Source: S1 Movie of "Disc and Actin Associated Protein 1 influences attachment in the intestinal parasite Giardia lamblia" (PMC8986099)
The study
Giardia trophozoites hold on to surfaces with a microtubule-based, suction-cup-like structure, the ventral disc. The authors study Giardia actin and a disc protein, DAAP1, by tagging them, depleting them and testing disc shape and attachment.

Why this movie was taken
It belongs to the basic description of the tagged, undepleted cells, to look at the disc in living cells on a surface. Green is most likely DAAP1-mNeonGreen (endogenous tag, live cells); the caption does not name the marker. Earlier work placed DAAP1 on the disc, enriched at the anterior overlap zone, where the microtubule sheet overlaps itself, and at the ventral groove, a hump at the posterior of the disc where the ventral flagella exit. Grey appears to be transmitted light (DIC), showing cell bodies and flagella. Single panel, several cells, 21 frames; frame interval not stated. Scale bar 15 µm.

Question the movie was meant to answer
Does the ventral disc change shape in live cells as their contact with the surface changes, and if so, in which part?

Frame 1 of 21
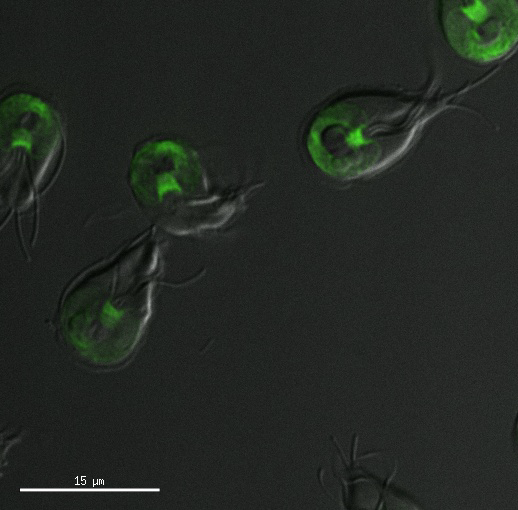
Giardia trophozoites grip surfaces with the ventral disc, a coiled sheet of microtubules and associated proteins domed around a bare central zone. How it holds is still debated: beating ventral flagella may draw fluid out from beneath it, or the disc itself may change shape to make suction. The sheet has often been treated as nearly rigid, so the movie asks whether it flexes as contact changes, and where.

The marker, most likely DAAP1-mNeonGreen, outlines the disc in five cells. It forms a broad arc around the dark bare zone, strong along the anterior margin, probably including the overlap zone, and strongest in a compact posterior patch where flagella emerge, which fits the ventral groove. That patch is a flared band or wedge in some cells and more pinched in the cell shown close up, so groove shape may vary, though tilt would also alter its outline.

The discs lie roughly face-on, consistent with cells on or close to the surface, but one frame cannot prove attachment. One cell holds its tail bent sharply sideways behind a rounded disc, so its posterior body flexes independently of the disc. The dimmer disc nearby may sit out of focus or carry less protein.

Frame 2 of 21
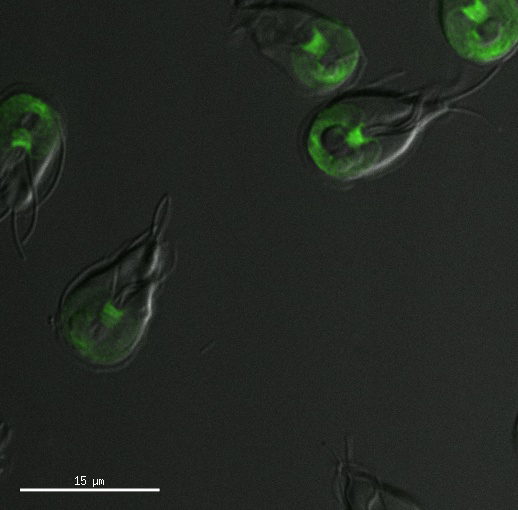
The population now separates into holders and swimmers. The cell with the sharply bent tail has left its place, and a cell with a similarly bright groove patch lies beside the upper attached cell. It may be the same trophozoite, moved about 20 µm and turned, or a new arrival; one step between frames cannot settle which. Lateral tail flexion is known to help Giardia steer, so that bend was probably part of swimming or turning. Its face-on disc, then, was not evidence of firm attachment.

The other four discs keep their positions and, to within about 5°, their orientations, although their flagella have changed posture, most clearly the caudal pair of the dimmer cell. Flagellar activity therefore need not dislodge a cell, and these four are probably attached, the dimmer one included.

In these holders, the DAAP1 arc and bare zone keep their outlines. The upper cell's disc pivots by about 5° on its spot, arc and groove together, which is enough to explain why its groove patch looks slightly different; no flexing is needed. The mobile cell's groove is broad and flared, but tilt could contribute.

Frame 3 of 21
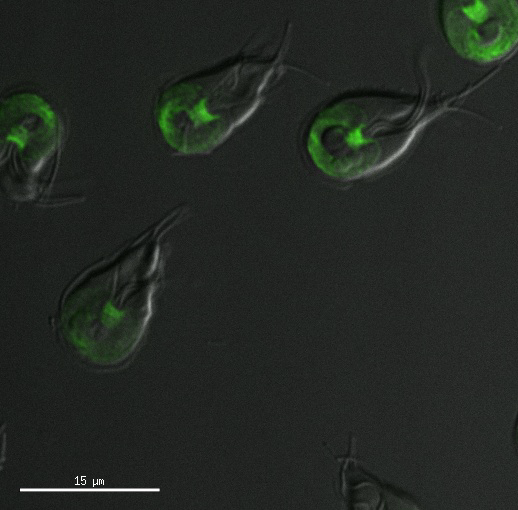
The free trophozoite is swimming and turning close to the surface without settling. If it is the cell that lay beside the upper attached trophozoite, it has moved about 16 µm and swung its anterior end by roughly a right angle. Its DAAP1-marked groove stays broad and flared, with its bare zone less open than in the attached neighbour. That hints at a disc shape tied to contact, but tilt or focus could produce the same difference.

The neighbour's disc keeps its round bare zone and groove outline while a posterior flagellum swings into a new posture, strengthening the view that flagellar motion need not deform a held disc. The dimmer cell likewise stays put.

The leftmost cell needs correcting as a firm holder: its groove and bare zone have pivoted together while its tail and caudal flagella shifted. It is probably only loosely attached, or turning on its disc. Its groove outline changes slightly too, but rotation may explain this.

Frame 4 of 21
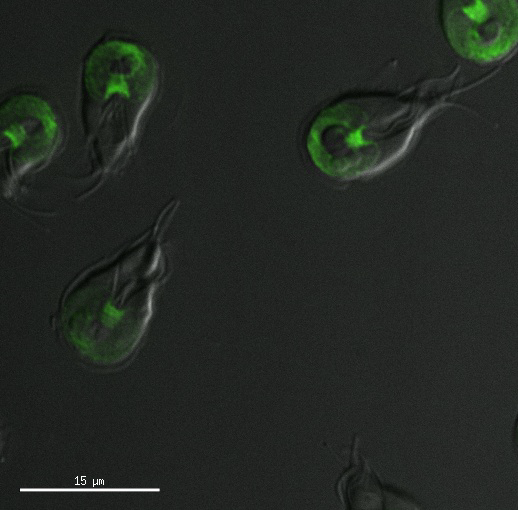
The free trophozoite is still skimming near the surface without gripping it. If it is the same cell, it has travelled roughly 9 µm and swung its anterior end around by about 130°, so that its tail now points away from its earlier heading. Its DAAP1-marked groove remains a wide, flared wedge with a concave posterior edge over the emerging ventral flagella, about 2.3 µm across as in the previous frames, which supports its being one cell. The firmly held neighbour's groove is narrower, about 1.7 µm, but the stationary cell at the field's edge has one about 2.5 µm wide, so groove width seems to differ between cells more than between swimming and holding. The swimmer's bare zone now looks more open, which weakens my earlier hint that openness marks contact.

The firmly held neighbour keeps its compact groove and round bare zone while its posterior flagella take up new positions. The leftmost cell turns again: its disc pivots another 20° almost on the spot, arc and groove together, while its tail stays bent behind it and its caudal flagella sweep sideways. The tail and flagella are therefore probably twisting a loosely held disc, not bending freely behind a fixed one. The dimmer cell's disc is unchanged.

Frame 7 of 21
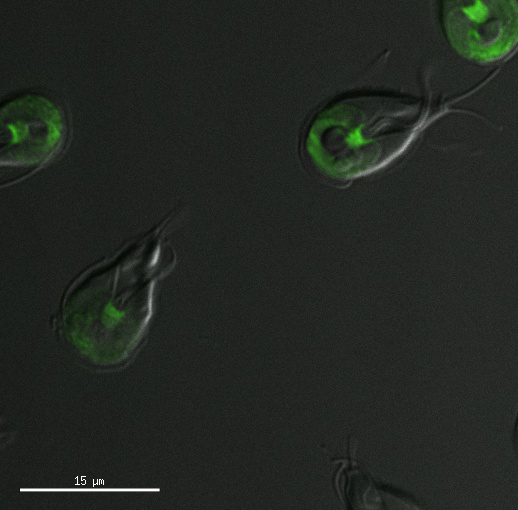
The leftmost trophozoite has pivoted again and then paused, while the free swimmer has left the field. Both changes happened in the first step. The leftmost disc turned about 22° in the same sense as before and shifted about 0.4 µm, with groove, arc and bare zone moving as one, then swung back about 6° and settled. It has now turned about 60° in all without leaving its place, so its disc is probably loosely held and free to rotate while something, such as a tether of weak suction, keeps it from drifting off. Its body now runs back in line with the disc, but its tail lies outside the field, so how far the bend straightened cannot be followed.

Its DAAP1-marked groove remains broad and concave while it pauses, as does that of the stationary cell at the field's edge, so a broad groove is compatible with staying in place.

The firmly held cell and the dimmer one keep their disc and groove outlines through repeated flagellar movements; the held disc only rocks by about 5° as a unit. Steady holding needs no visible flexing of the disc.

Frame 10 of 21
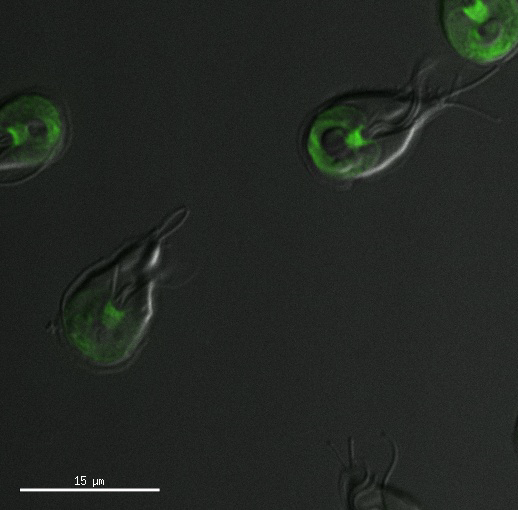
The dimmer trophozoite passes an informal test of grip: a swimmer comes right up against its flank and is gone by the next frame, yet its disc shifts by less than 0.1 µm and its groove and cell outline stay put. This strengthens the case that it is attached, although contact may have been only a light brush.

The visitor is probably not the earlier swimmer seen the same way. Its DAAP1-marked groove is smaller, about 1.8 µm across and 1.2 µm front to back against roughly 2.3 by 1.9 µm, and its posterior edge is only shallowly concave. Its anterior arc is also faint and blurred beside a very bright groove, which suggests that the front of the disc was tilted out of focus. Tilt could foreshorten the groove too, so the visitor may be another cell or the same one at an angle, and a single view cannot show a groove changing shape.

The dimmer cell's caudal flagella open into a loop, and the firmly held cell's posterior flagella keep changing posture, while both grooves and bare zones hold their form. The leftmost disc turns back by about 8° as a unit and otherwise stays in place.

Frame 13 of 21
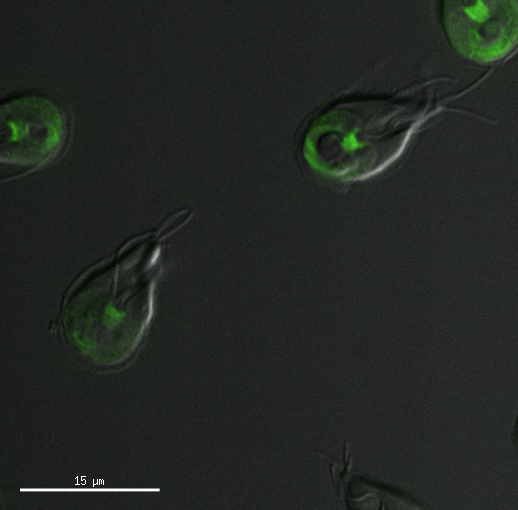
The firmly held trophozoite now bends its tail as well as its flagella. The tail flexes strongly to one side, with its caudal flagella curling, then straightens, yet the DAAP1 arc keeps its shape and the bare zone stays round. The disc creeps obliquely forward by about 0.6 µm, half of it during the bend and half as the tail straightens, when the disc also pivots about 6°. The other stationary discs do not shift with it, so this is probably a small slip of the cell under flagellar or tail force. Its grip resists detachment but is not perfectly fixed. The groove moves with the arc and keeps its width of about 1.7 µm, so the disc slips as a unit.

The leftmost disc pivots about 17° more, groove and bare zone together, early in the interval and then stays there, so its hold remains loose. Its groove looks slightly more crescent-like, but it is still about 2 µm wide and does not turn or shift against the arc; slight flexing, tilt or focus could account for that.

The dimmer cell bows a flagellum out along its flank while its disc stays still.

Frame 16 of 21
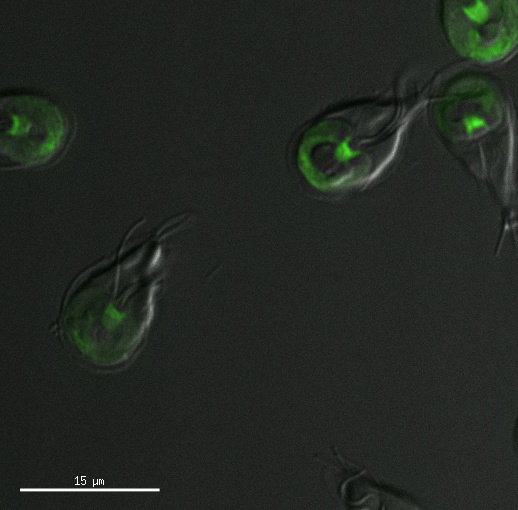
The firmly held trophozoite is losing its fixed position and now slides to and fro without letting go. Its disc slips back about 0.4 µm, returns by the same amount in the next frame, and then slides about 1.3 µm with an 8° pivot in the last step, just as another cell appears over its caudal flagella. The dimmer cell stays put, so the motion is the cell's own. The newcomer may have nudged it at the end, but the sliding had begun before it was visible, so flagellar thrust against a weakening hold is at least as likely. The flanks of the DAAP1 arc blur and change brightness in the middle frames, probably because the cell rocked or moved during exposure, and by the last frame the arc, round bare zone and groove look as before. "Held" here probably means sliding contact, not a locked seal; in other work, skimming cells keep the disc's rim against the surface while the bare area lifts (PMC3150270).

The newcomer's disc faces the surface, with a bright groove about 1.8 µm across and a faint, blurred arc, much like the visitor that brushed the dimmer cell. It could be swimming or just landing; one view cannot tell.

The leftmost disc pivots again by about 20°, mainly midway through the interval, confirming its loose hold, with groove and arc turning together.

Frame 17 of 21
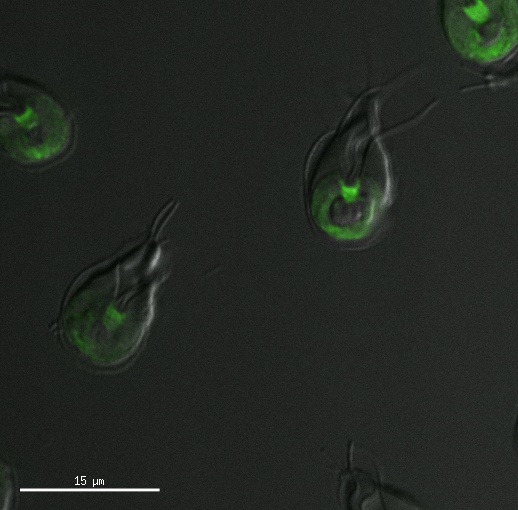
The trophozoite I called firmly held has lost its fixed grip. In one step its disc travels about 6 µm and swings its anterior end by roughly 55°, while the newcomer moves off from its tail; its bright anterior DAAP1 arc and the matching shape of its disc support this identity. The earlier sliding was probably the start of release, or of skating close to the surface; a collision or flagellar thrust could have driven it.

This gives the best test so far of one disc across a change in contact, and the disc passes through it almost unchanged. Once its rotation is allowed for, the groove has the same two posterior horns flanking the ventral flagella, the same width of about 1.7 µm and the same place relative to the anterior arc as before. Its more symmetrical look is mainly the disc being seen in a new orientation, now with the tail straighter behind it. The one candidate change is along one flank, where the dim edge of the disc lies about 0.2 µm closer in; slight flexing of that flank, tilt, or weak signal could each explain so small a shift.

The leftmost disc pivots another 40°, groove and bare zone together. The dimmer cell moves its flagella over an almost motionless disc, so grip differs between neighbours.

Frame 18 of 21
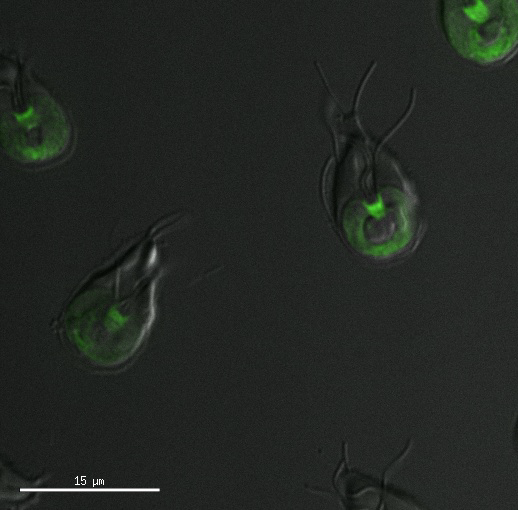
The released trophozoite keeps skating near the surface but covers less ground than in the previous step. Its disc shifts about 4 µm obliquely to its anterior axis and turns about 27°. Its tail swings by a similar amount, and the caudal and posterior flagella splay behind it, so the cell turns largely as one body under what is probably flagellar thrust. Some contact with the surface may persist; skimming cells in other work keep the disc rim and flange against it (PMC3150270).

Its DAAP1 arc and round bare zone keep their form, and the two-horned groove turns with them. Movement across the surface therefore brings no visible bending of the disc.

The leftmost cell swings its tail and ventral flagella around while its disc turns only about 6°. Its groove turns with the arc and stays in place against it, so the tail and flagella bend freely behind a disc that holds its shape; the groove's concave edge is now merely seen with the flagella leaving it straight behind.

The dimmer cell is no longer quite motionless: its disc pivots about 5°, carrying the groove about 0.3 µm, as its caudal flagella move behind it.

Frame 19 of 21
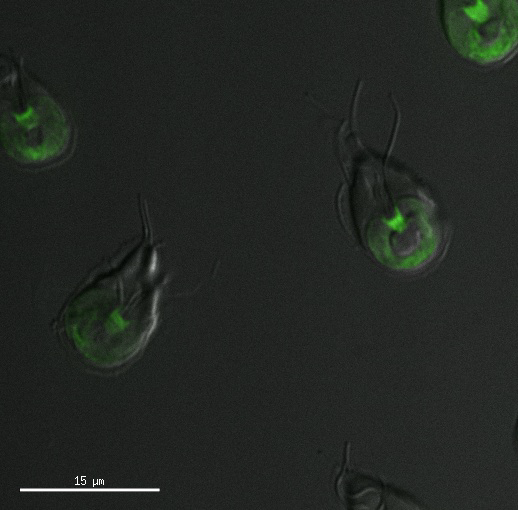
The released trophozoite is still skating, a little more slowly. Its disc moves about 3 µm, well to the side of its anterior axis, and turns a further 14° in the same sense as before. The tail turns by a similar amount, so the cell again swings nearly as one unit instead of bending behind its disc. Caudal and posterior flagella change posture, and flagellar thrust with residual drag at the surface could give this oblique path, though the frames show no forces.

Its DAAP1 arc, bare zone and two-horned groove turn together with little change in outline, so the disc keeps its shape while it slides.

The leftmost disc pauses, its groove unchanged while the ventral flagella shift. The dimmer cell sweeps its caudal flagella through a wide angle, and this time its disc follows: arc and groove pivot together by about 10°, moving the groove about 0.4 µm around the steadier anterior end. Arc and groove keep their spacing, so this is a twist of a partly held disc, probably driven by its tail or flagella, and not local bending of the groove.

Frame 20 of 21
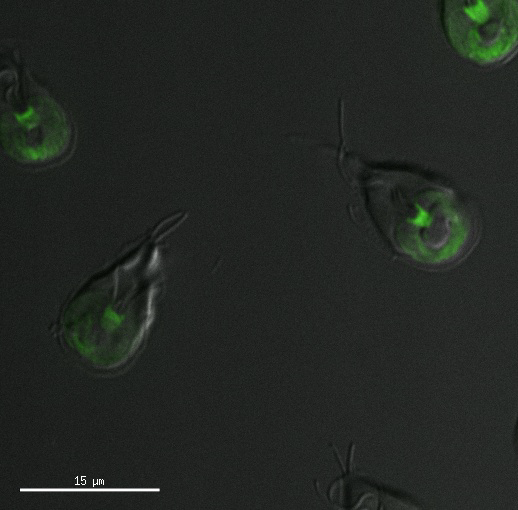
The released trophozoite is still turning close to the surface, now swinging its front end more than moving forward. Its disc sweeps about 3.3 µm, well to the side of its anterior axis, while the posterior end moves less, roughly 2 µm. Disc and tail turn together by about 20°, continuing the earlier sense. Posterior and caudal flagella change posture, so uneven thrust or drag could drive the pivot. The DAAP1 arc, bare zone and two-horned groove keep their form and their places relative to one another, so this disc is carried through the turn as a nearly rigid unit.

The dimmer cell untwists. As its caudal flagella swing back, its disc turns back by nearly 20°, returning the groove about 0.7 µm toward its earlier place. The anterior arc turns by the same angle; it only seems to move less because the disc pivots about its anterior side. A whole-disc pivot that reverses within one frame suggests a disc that gives under tail or flagellar force without letting go.

The leftmost disc stays put as its flagella curl behind it.

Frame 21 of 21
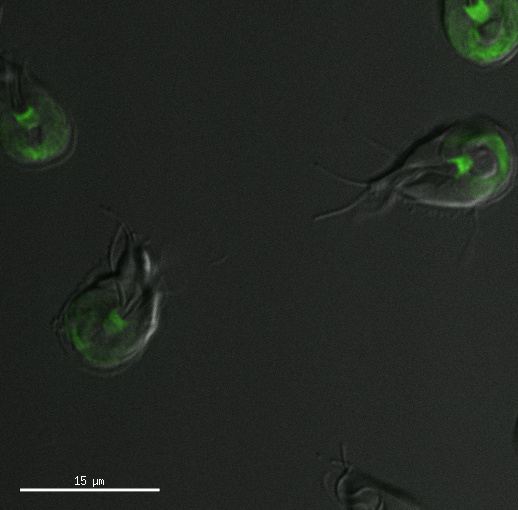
The released trophozoite makes its largest move since it first let go: its disc travels about 9 µm and its whole body swings roughly 55°, with disc and tail turning together and the caudal flagella spread behind it. Flagellar thrust with little surface grip is the likely cause. The bare zone stays round, and the groove keeps its two horns around the ventral flagella and its width of about 1.7 µm, one horn being longer as it was while the cell was held. The DAAP1 arc is strong anteriorly and fades along the flanks, also as before release, so its unevenness belongs to the disc's protein pattern and does not show a new tilt.

The dimmer cell bends its tail strongly aside and looks shorter, and its disc pivots about 15° again, in the same sense as its earlier twist. Arc and groove turn together, carrying the groove about 0.6 µm around the steadier anterior side. Tail bending thus seems to twist the held disc as a whole, though which force turns it is not visible.

The leftmost disc holds still as its flagella uncurl. Across the movie the discs turn, creep and slide, while groove and anterior arc keep nearly the same form and spacing.

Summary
Giardia trophozoites grip with a ventral disc while eight flagella and a flexible tail supply motion. DAAP1 (the probable marker) shows the anterior arc, the bare zone and the posterior groove where the ventral flagella emerge. The frame interval is unstated, so times are frame numbers.

In frames 1–4 a free trophozoite, probably one cell throughout, swam and turned near the surface with a broad, flared groove, then left. Through frame 10 its neighbour held position with a round bare zone and compact groove despite moving flagella. It crept about 0.6 µm by frame 12, slid back and forth by about 0.4 µm in frames 14–15, and slid 1.3 µm at frame 16, as another cell appeared over its tail. At frame 17 it moved 6 µm and turned 55°, then skated and turned through frame 21.

The leftmost cell pivoted about 140° almost in place, in several steps of 15–40°. The dimmer cell withstood a visitor at its flank, then pivoted nearly 20°, turned back and pivoted again in frames 18–21 as its caudal flagella and tail moved. Grip therefore ranged from steady holding to pivoting, creeping and skating, with flagellar or tail force the probable driver.

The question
No clear change of disc shape with contact is seen here. The best evidence is one trophozoite before and after release (frames 1–16 against 17–21). Allowing for rotation, its groove kept its two horns, its width of about 1.7 µm and its place against the anterior arc to about 0.1 µm. The only candidate is one dim flank, whose edge lay roughly 0.2–0.3 µm closer in after release; flexing, tilt or fading signal could explain it. The groove and arc of the leftmost and dimmer cells also turned together, within about 3°. Groove width differed between cells, from 1.7 to 2.5 µm, among both stationary and moving ones, so it does not report contact. Over these frames the discs behaved as nearly rigid units. Smaller bending, changes in dome height and flexing during a firm landing are not excluded: no landing was followed, contact was not measured, and the released cell may have kept some contact while skating.

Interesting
1. Discs pivoted without leaving their place. The leftmost cell turned one way, the released cell about 170° the other way, and the dimmer cell both ways. Turning sense is therefore not fixed by the disc's chiral spiral and may be set by flagella or tail. The turns are clear, but few cells were followed. Test: track many cells and score turning against tail bend.

2. Creep and to-and-fro sliding preceded release, beginning before another cell came into view. Grip may fail gradually, with a collision helping at the end. In other work, contacts are lost stepwise during detachment, the bare area first (PMC3150270). The sequence is clear; causation is weak, since the dimmer cell withstood a visitor. Test: interference reflection or evanescent-wave imaging of contact, with controlled flow or micropipette nudges.

3. The dimmer cell's disc twisted and returned as a unit while its tail and caudal flagella moved. A partly held disc may rotate under tail force and spring back without detaching. Confidence is moderate for the twist and low for its cause. Test: fast three-dimensional imaging of DAAP1 with a second disc marker, with flagellar beating inhibited or DAAP1 depleted.

